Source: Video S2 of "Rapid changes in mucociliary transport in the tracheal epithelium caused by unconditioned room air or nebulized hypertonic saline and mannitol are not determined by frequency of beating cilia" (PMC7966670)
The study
The authors mount opened lamb tracheas flat in a bath, perfused from below with warm oxygenated Krebs–Henseleit solution, pass air over the epithelium at 25 L/min, and film mucus transport and beating cilia while changing the air or adding nebulized solutions.

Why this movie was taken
It is the hypertonic saline test. Air at 38 °C and 100% relative humidity flows for 20 s, then nebulized 7% NaCl is added to the same air for 60 s (20–80 s on the plot). Left: unstained reflected-light video of the epithelial surface, recorded at 30 frames per second; scale bar 100 µm. Natural particles on the mucus are tracked for mucus transport velocity (MTV); background flicker comes from beating cilia and gives cilia beat frequency (CBF). Blue and cyan boxes mark CBF analysis regions (most of the field, and the top left corner). Right: plot of CBF (blue, cyan) and MTV (orange), 0–100 s, with a white time cursor; grey shading marks nebulization.

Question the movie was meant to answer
Do mucus transport and cilia beating change during and just after nebulized hypertonic saline, and if so how and when?

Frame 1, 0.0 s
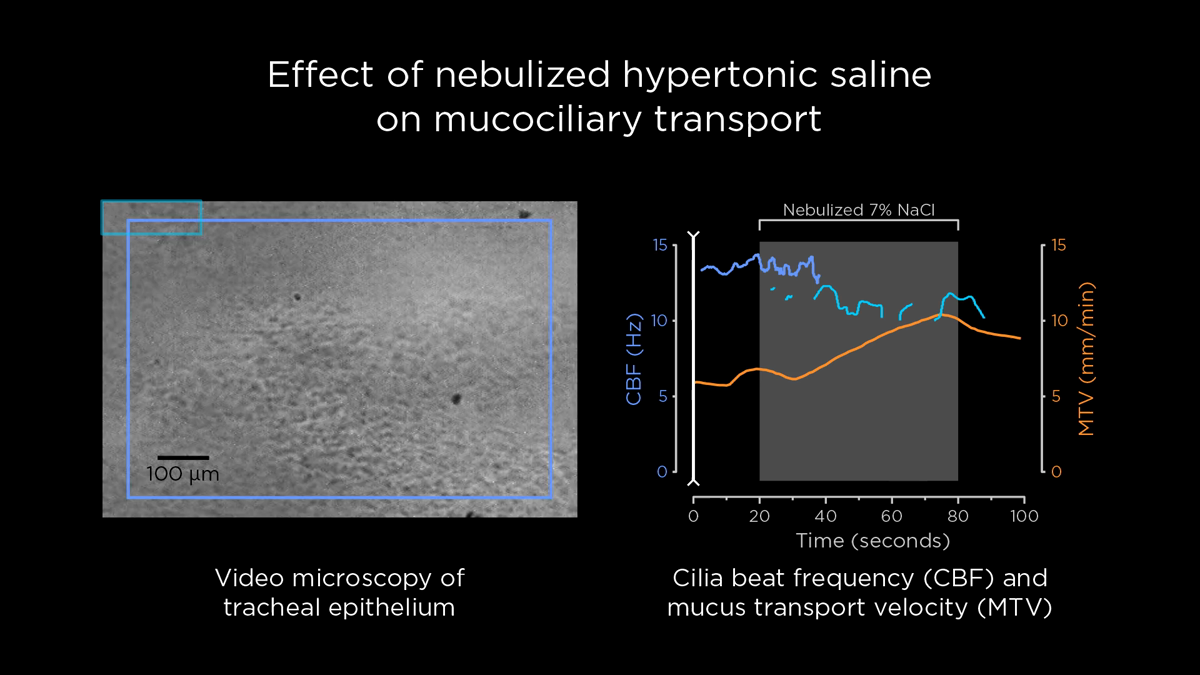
The tracheal epithelium is a self-clearing surface: ciliated cells, each with a couple of hundred cilia, beat in coordinated waves within a thin, watery periciliary layer, and the cilia tips push a mucus sheet that in life would carry trapped debris toward the larynx. Goblet cells and submucosal glands supply the mucins, while epithelial ion transport, with water following by osmosis, sets how hydrated and how thick the layer is. Transport therefore depends on both the motor (dynein-driven beating) and the load and coupling (mucus viscosity, liquid depth). Nebulized 7% NaCl, roughly eight times plasma osmolarity, should draw water out through the cells, so it may loosen the mucus yet also shrink and stress the ciliated cells; measuring both variables can separate these effects.

At this point the tissue is at baseline under warm, saturated air, which should limit evaporative drying. The few dark particles riding on the mucus serve as transport markers, and the mottled surface is where beating makes the light flicker, though one still frame cannot show motion. At the cursor, the plot gives CBF near 13.5 Hz and MTV near 6 mm/min, about 100 µm/s. That is roughly 7 µm of mucus advance per beat, about one cilium length, so cilia and mucus are active and well coupled.

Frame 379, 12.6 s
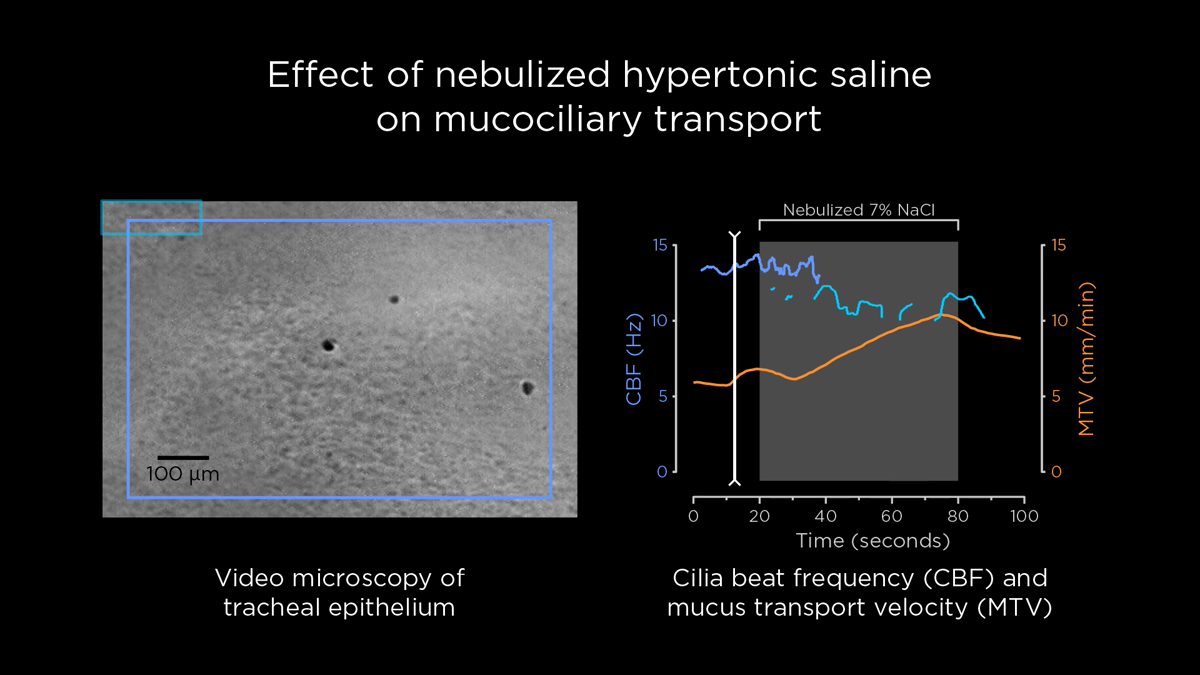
Before any saline arrives, the ciliated cells carry the mucus as one cohesive sheet. Individual particles can be followed across the field on parallel, nearly straight paths at roughly 90–105 µm/s, about 5.5–6.5 mm/min, in line with the plotted MTV. Neighbouring particles keep almost constant spacing, and a clump with smaller satellites crosses intact. The mucus is therefore translating with little visible shear or stretching, as expected if a cross-linked mucin gel averages the pushes of many cilia. Meanwhile, the mottled epithelial texture stays in place beneath the passing particles, so this is mucus transport rather than tissue drift.

On the plot, MTV dips slightly to about 5.7 mm/min near 10 s and then starts to rise, while CBF stays around 13–13.5 Hz. Nebulization has not begun, so these shifts are baseline variation, perhaps from passing patches of mucus with different thickness or grip. Later saline effects must exceed this.

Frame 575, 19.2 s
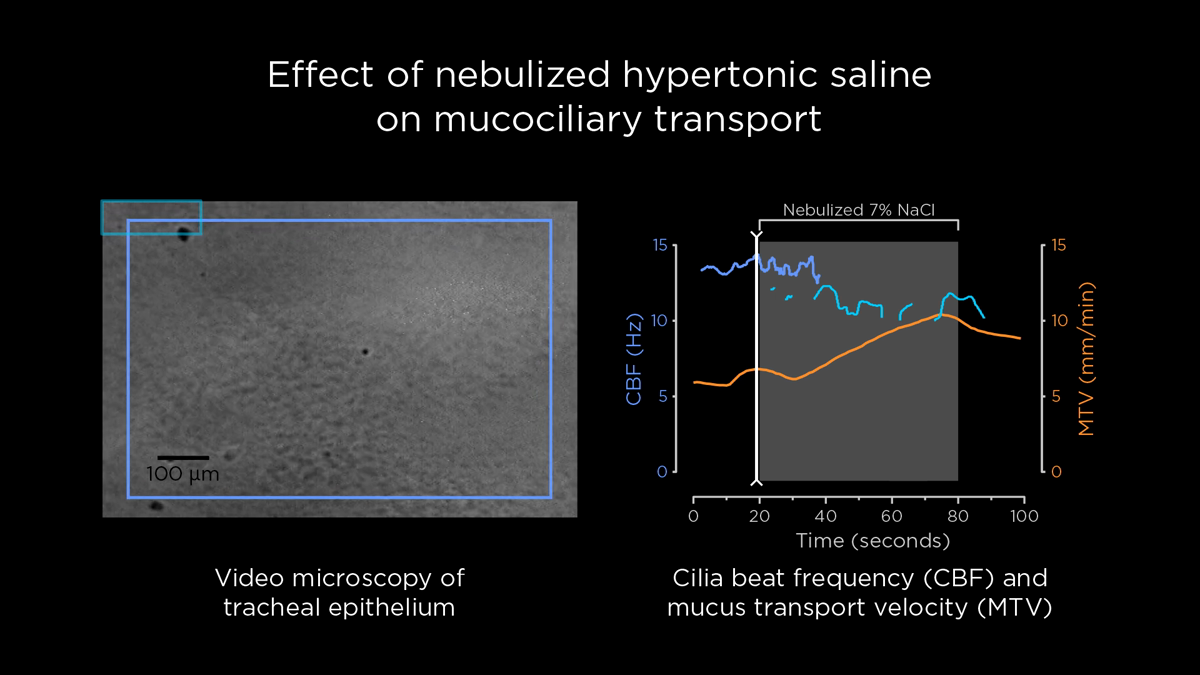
The ciliated cells drive the mucus slightly faster just before the saline period. One particle keeps a nearly straight path across the field at about 110 µm/s, or 6.6 mm/min, supporting the plotted MTV rise from about 5.7 to 6.8 mm/min. CBF also climbs, unevenly, from about 13 to just over 14 Hz. MTV gains nearly 20% but CBF less than 10%, so mucus advance per beat rises from roughly 7 to 8 µm. Faster beating may contribute, but grip or load probably changed too, perhaps because a different patch of mucus is passing over. Because most of this rise precedes saline, it shows how much transport can wander without an osmotic stimulus.

At the end, the whole field darkens abruptly, probably because the first aerosol blocks or scatters light, so the fainter epithelial texture is not evidence that cilia have slowed. Particles still advance, and no osmotic response is yet visible.

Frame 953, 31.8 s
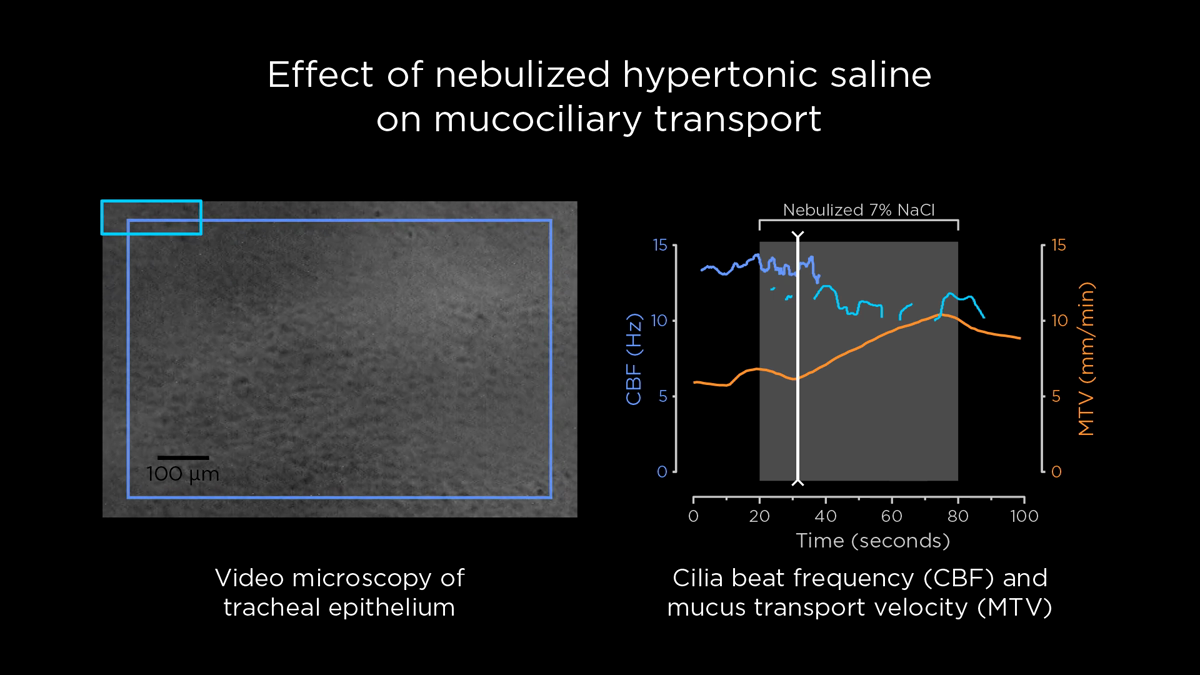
The epithelium has now had about 12 s of saline, yet its mucus transport still does not exceed baseline variation. The mucus slows instead: the particle carried over from the last interval moves at about 115 µm/s until 23 s, and the few followed around 30–32 s move at about 100 µm/s, in the same direction as before, fitting the plotted MTV fall from 6.8 to about 6.2 mm/min. Whole-field CBF also slips, raggedly, from just over 14 to about 13–13.5 Hz, so advance per beat stays near 7.5–8 µm. Cilia–mucus coupling has thus changed little, and no lubricating effect shows yet. Deposition, salt mixing and water movement into the surface liquid probably account for the lag.

Ciliated cells in the small corner region give brief CBF readings of only 11.5–12 Hz, perhaps early osmotic slowing, but that region has no pre-saline trace for comparison. The field flickers yet has never regained its earlier brightness since about 18.5 s, so aerosol has probably been overhead continuously, starting slightly before the plotted 20 s; it may make the flicker-based CBF noisier. Beneath it the fixed epithelial texture keeps its relative contrast, so aerosol by itself does not hide the cells.

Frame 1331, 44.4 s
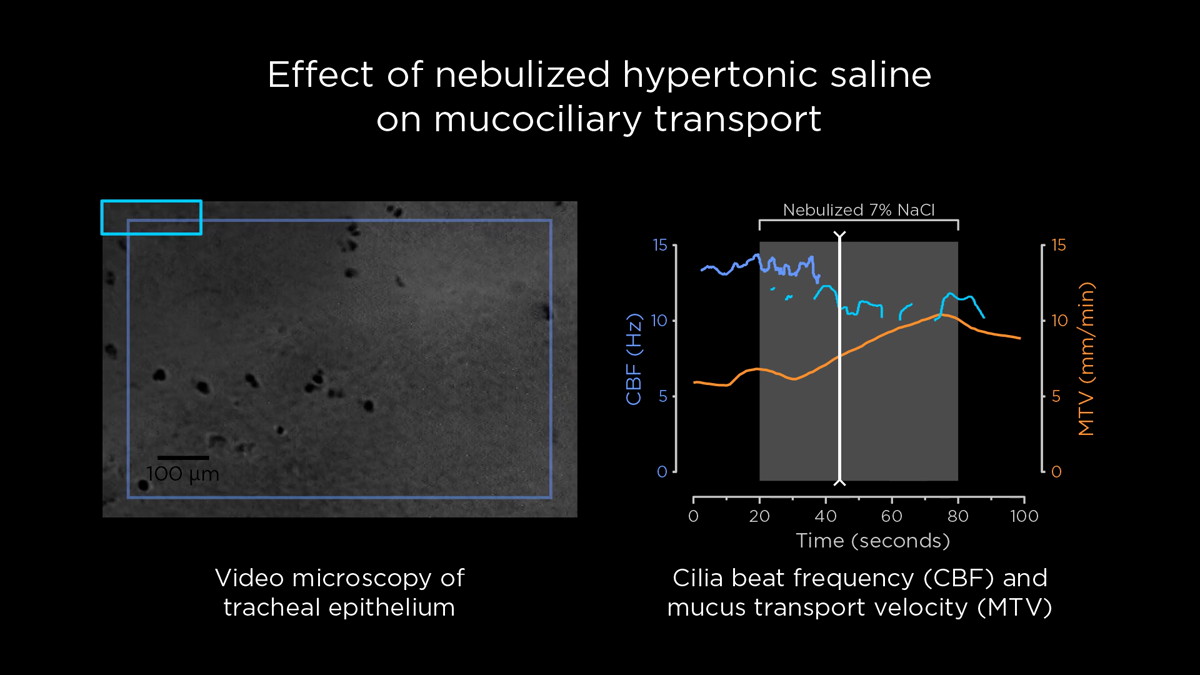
Transport and beating now come apart: the mucus accelerates beyond its baseline range while CBF falls. Particles advance along near-parallel paths at about 100–110 µm/s early in this interval and 130 µm/s by its end, or just over 6 to nearly 8 mm/min. This supports the plotted MTV rise from 6.2 to about 7.7, which began roughly 11 s after saline started. The sheet also begins to turn: from about 39 s its shared path swings, by about 7° from the direction at the start of this interval. All of the added speed lies along one axis, while the crosswise part stays near 40–45 µm/s.

The last whole-field CBF reading, near 38 s, is about 12.5 Hz; the corner region then peaks near 12.3 and drops to about 11 Hz. Advance per beat therefore approaches 12 µm, although comparing regions makes this rough. Faster beating cannot explain the gain. Osmotically drawn water has probably diluted and loosened the mucus, lowering its drag, while cell shrinkage may slow the ciliary motor. The turn hints that something besides the local cilia, such as airflow or neighbouring mucus, also steers the loosened sheet.

The mucus brings in many more particles from about 34 s, perhaps debris freed upstream, and neighbours largely keep their spacing, so the layer still moves coherently. The epithelial texture begins to fade, possibly beneath deeper liquid; losing the whole-field CBF trace does not mean cilia stopped.

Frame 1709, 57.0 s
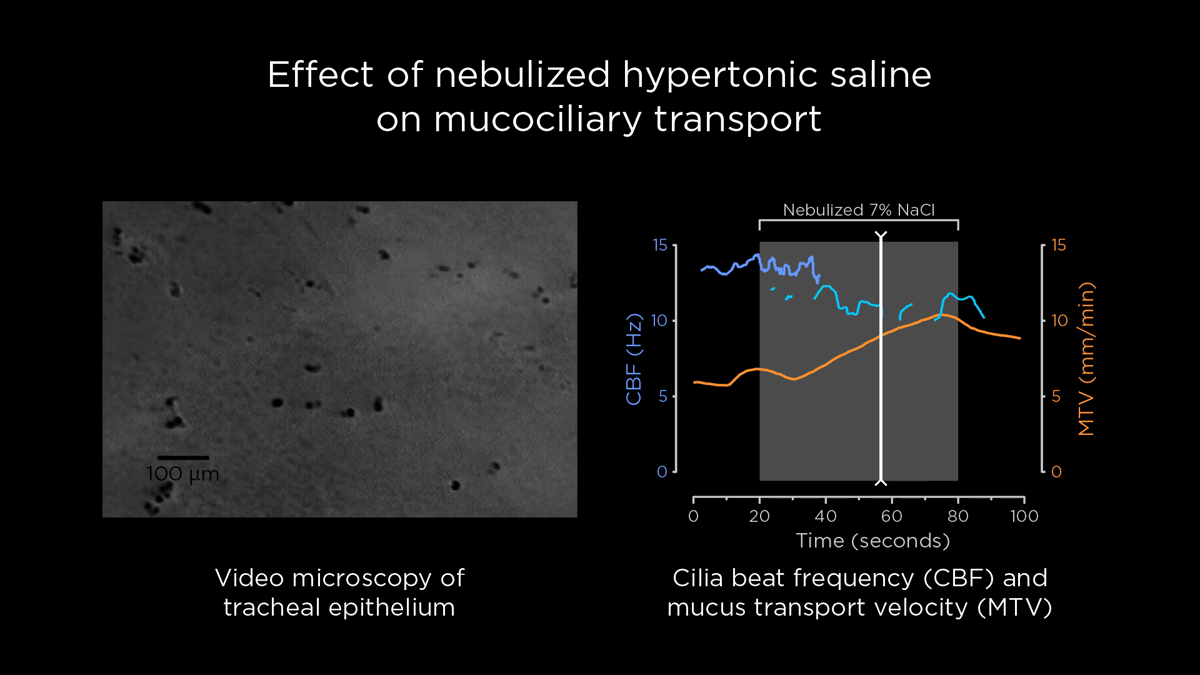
The mucus keeps speeding up while measured beating stays slow, so the saline response is strengthening rather than leveling off. Particles move at about 130 µm/s early in the interval and 150 µm/s by its end (roughly 7.8 to 9.1 mm/min), supporting the plotted MTV rise from 7.7 to about 9. Corner-region CBF wavers between 10.4 and 11.2 Hz, then dips toward 10 before its trace breaks.

Advance per beat is now about 14 µm, twice baseline, though CBF elsewhere is unknown. The path keeps turning, by about 13° in all, and the crosswise part of the motion falls from about 40 to 34 µm/s even as the rest accelerates. Uniformly lower drag under an unchanged local push should speed both parts alike. So hydration probably loosens the mucus, but a pull from neighbouring mucus or a push from the steady airflow may add to it.

A row of four particles crosses with its spacing nearly unchanged, and particles elsewhere keep pace, so the mucus still moves as a coherent layer rather than dispersing. It continues to bring in abundant debris. The fixed epithelial texture fades further, to about half its baseline contrast even after allowing for brightness, while many particles riding on the mucus stay sharp. Dimming alone does not explain that; deeper or hazier surface liquid, or the cells slipping out of focus, could.

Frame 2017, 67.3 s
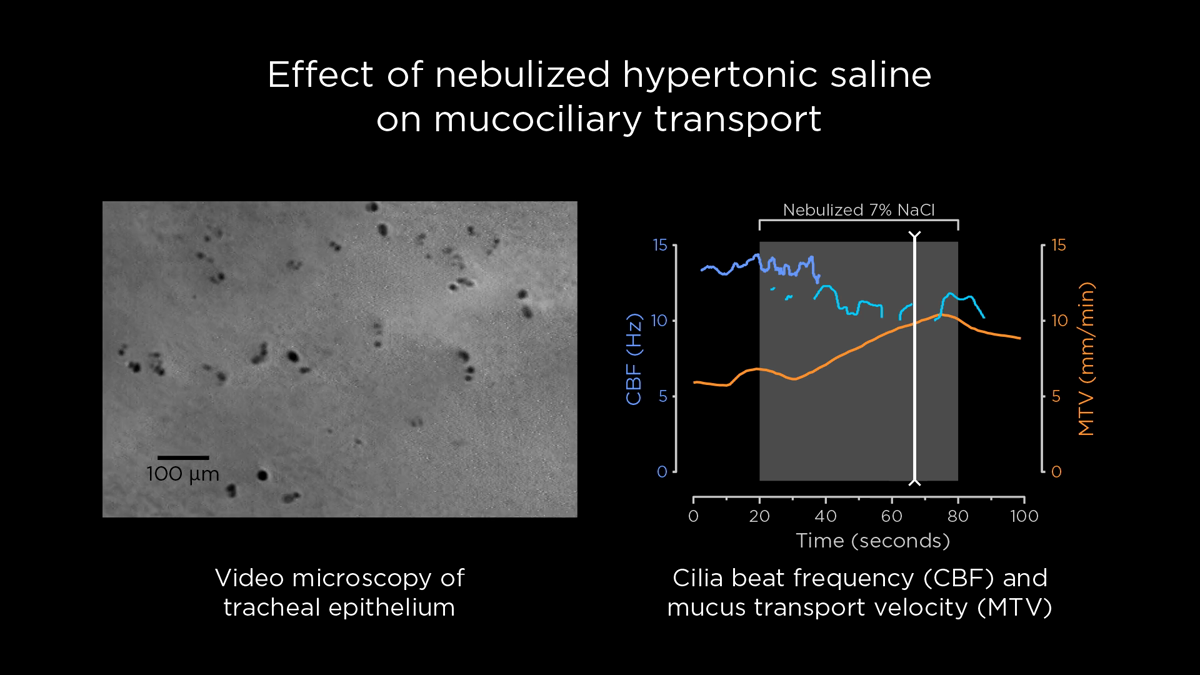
The mucus keeps gaining speed, though a little more gradually, and slow-beating cilia still move it farther per beat. Particle speed averages about 150 µm/s early in the interval and 165 µm/s by its end (9.0 to 9.9 mm/min), matching the plot. Corner-region CBF returns at about 62 s, rises from 10 to roughly 11 Hz, then breaks off. The local motor is therefore slowed but not failing progressively. Advance per beat is about 15 µm, little above the last estimate, so reduced drag or better coupling may be nearing its limit. The sheet's turn also slows, adding about 4°, and the crosswise motion is down to some 27 µm/s.

Sharp and blurred particles, probably at different depths, advance almost equally between 65.6 and 67.3 s, and pairs hold their spacing. The mucus thus slides as a gel-like sheet, with any shear probably confined to the liquid beneath.

The fixed epithelial texture drops to about a third of its baseline contrast and stays faint even as the field brightens, so dimming alone cannot explain its loss. Deeper surface liquid over the cells is plausible, but defocus or glare could look the same.

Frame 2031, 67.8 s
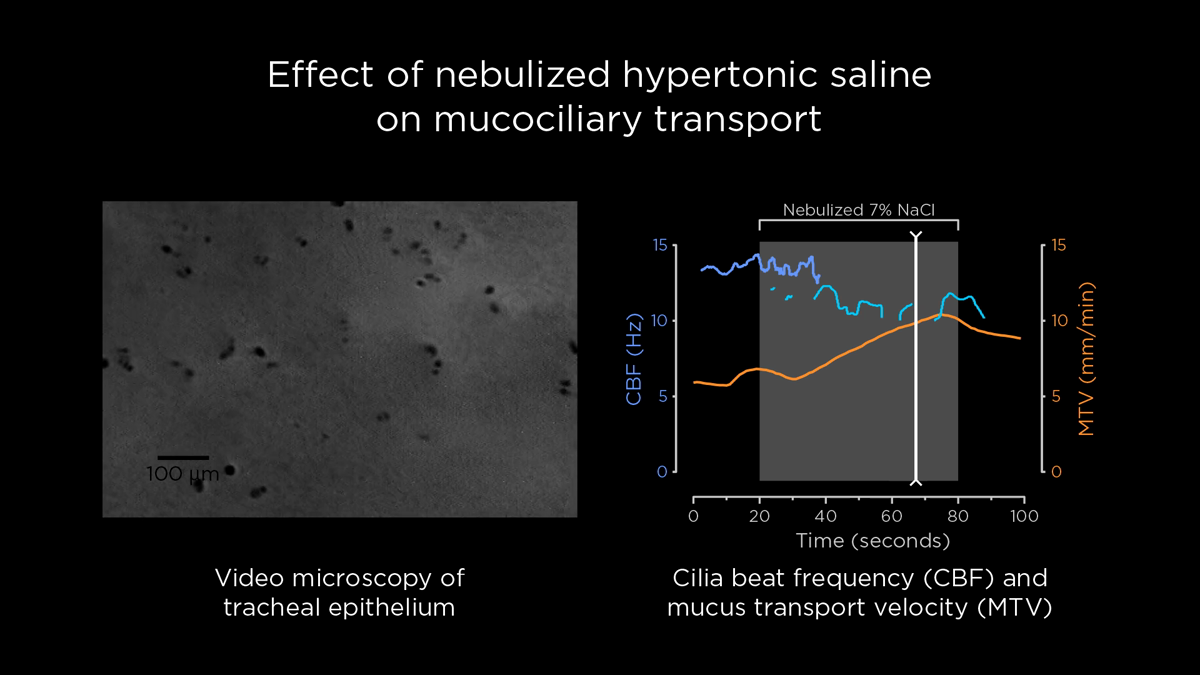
The mucus keeps gliding fast as one sheet, with no new change in the saline response. Particles across the field, sharp and blurred alike, all advance at about 165 µm/s along the same slightly oblique direction, and their pairs and clusters stay intact. That speed fits the plotted MTV of nearly 10 mm/min, but the interval is too short to show whether the mucus is still accelerating. The nearly equal advances support a gel that remains cross-linked despite probable hydration, sliding over thinner liquid.

CBF has no reading here, but this does not imply that cilia stopped. At this scale viscosity overwhelms inertia, so the mucus cannot coast and needs a continuous push. Beating cilia are the likely source, although airflow could contribute. The field darkens steadily, probably from denser aerosol, which could help hide the ciliary flicker.

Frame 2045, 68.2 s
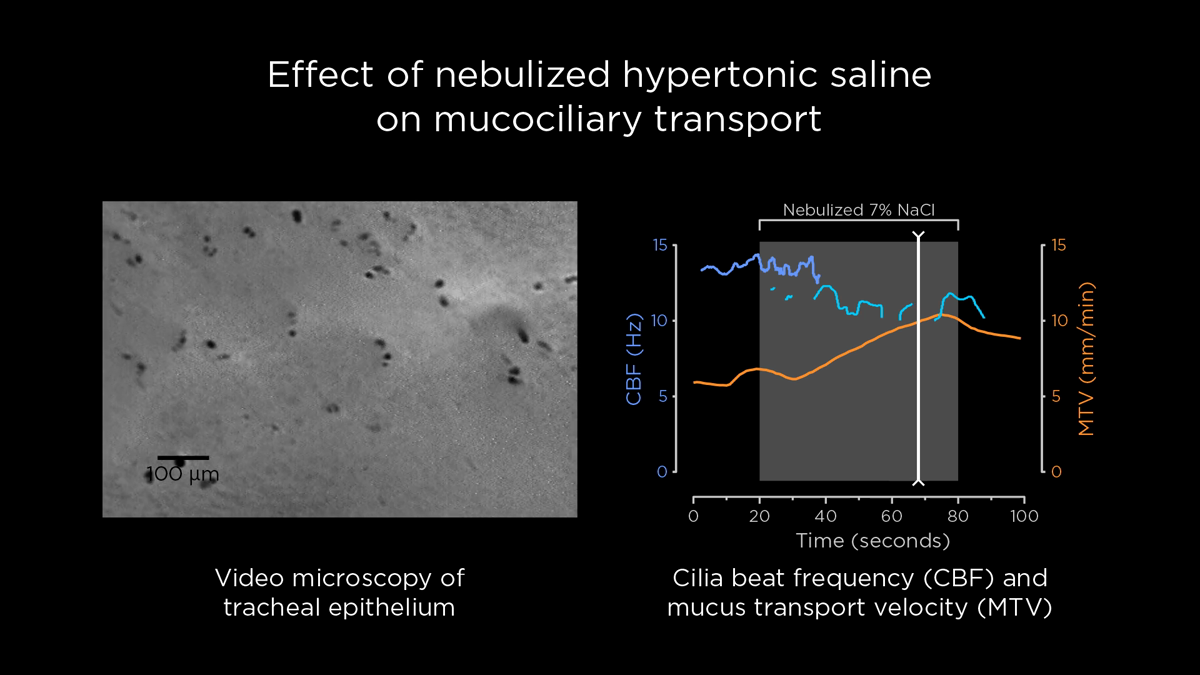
The mucus keeps gliding quickly and evenly as one layer, with no clear new change in transport. Particles advance along the same slightly oblique path at about 165 µm/s, the same as in the preceding half-second and matching the plotted 10 mm/min, so there is no surge. Sharp and blurred particles agree to within a few percent and small clusters keep their shape, so the probably hydrated mucus still transmits force as a connected gel.

CBF remains unmeasured. The field brightens markedly, so the preceding dimming was transient, as expected from uneven aerosol, yet the epithelial texture returns only as faint streaks. A soft shadow enters with one particle and moves along with it, perhaps a fold or bump in the mucus surface, suggesting the layer is not perfectly smooth.

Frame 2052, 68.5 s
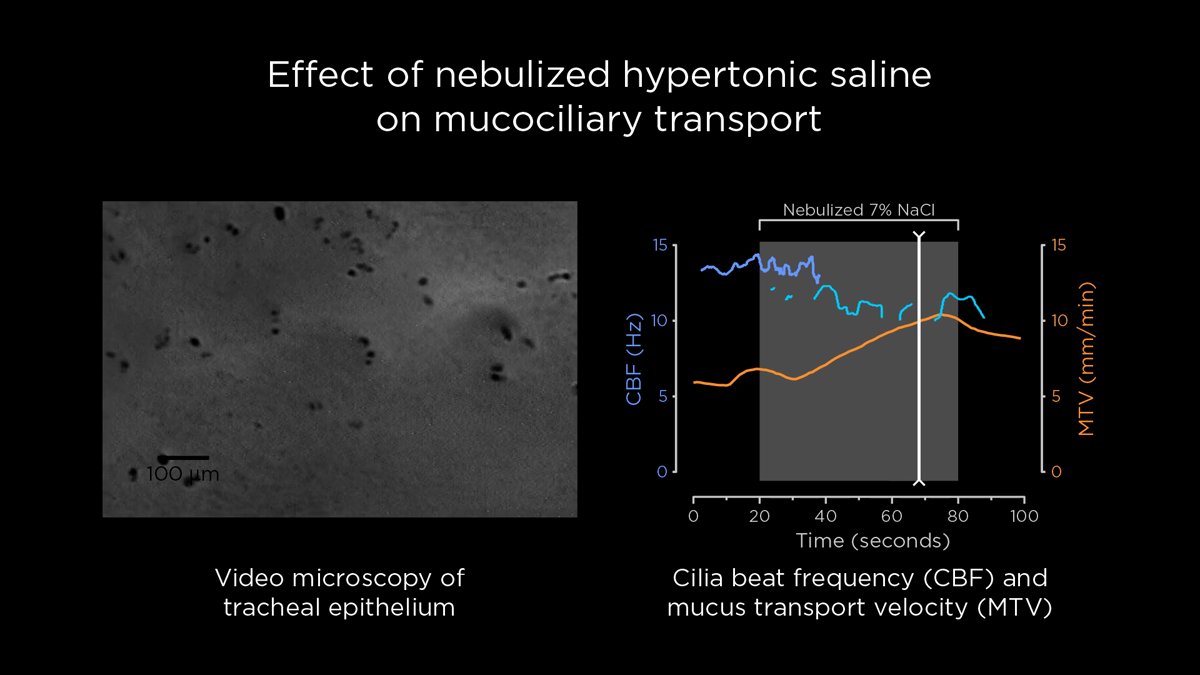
The mucus continues its fast, coherent glide with no new change in the saline response. Particles across the field each advance about 30–35 µm in the same direction, and the pairs, triplets and elongated particles keep their spacing and orientation, so the gel shows no visible stretching or rotation. The advance since 67.3 s comes to just under 200 µm in 1.2 s, or about 165 µm/s, which fits the plotted MTV of nearly 10 mm/min.

The soft shadow keeps pace with its particle even as the whole field darkens again. It therefore belongs to the moving mucus rather than to the fixed epithelium or passing aerosol, which strengthens the idea of a fold or bump in the layer. CBF still has no reading, so the state of the ciliary motor remains unknown.

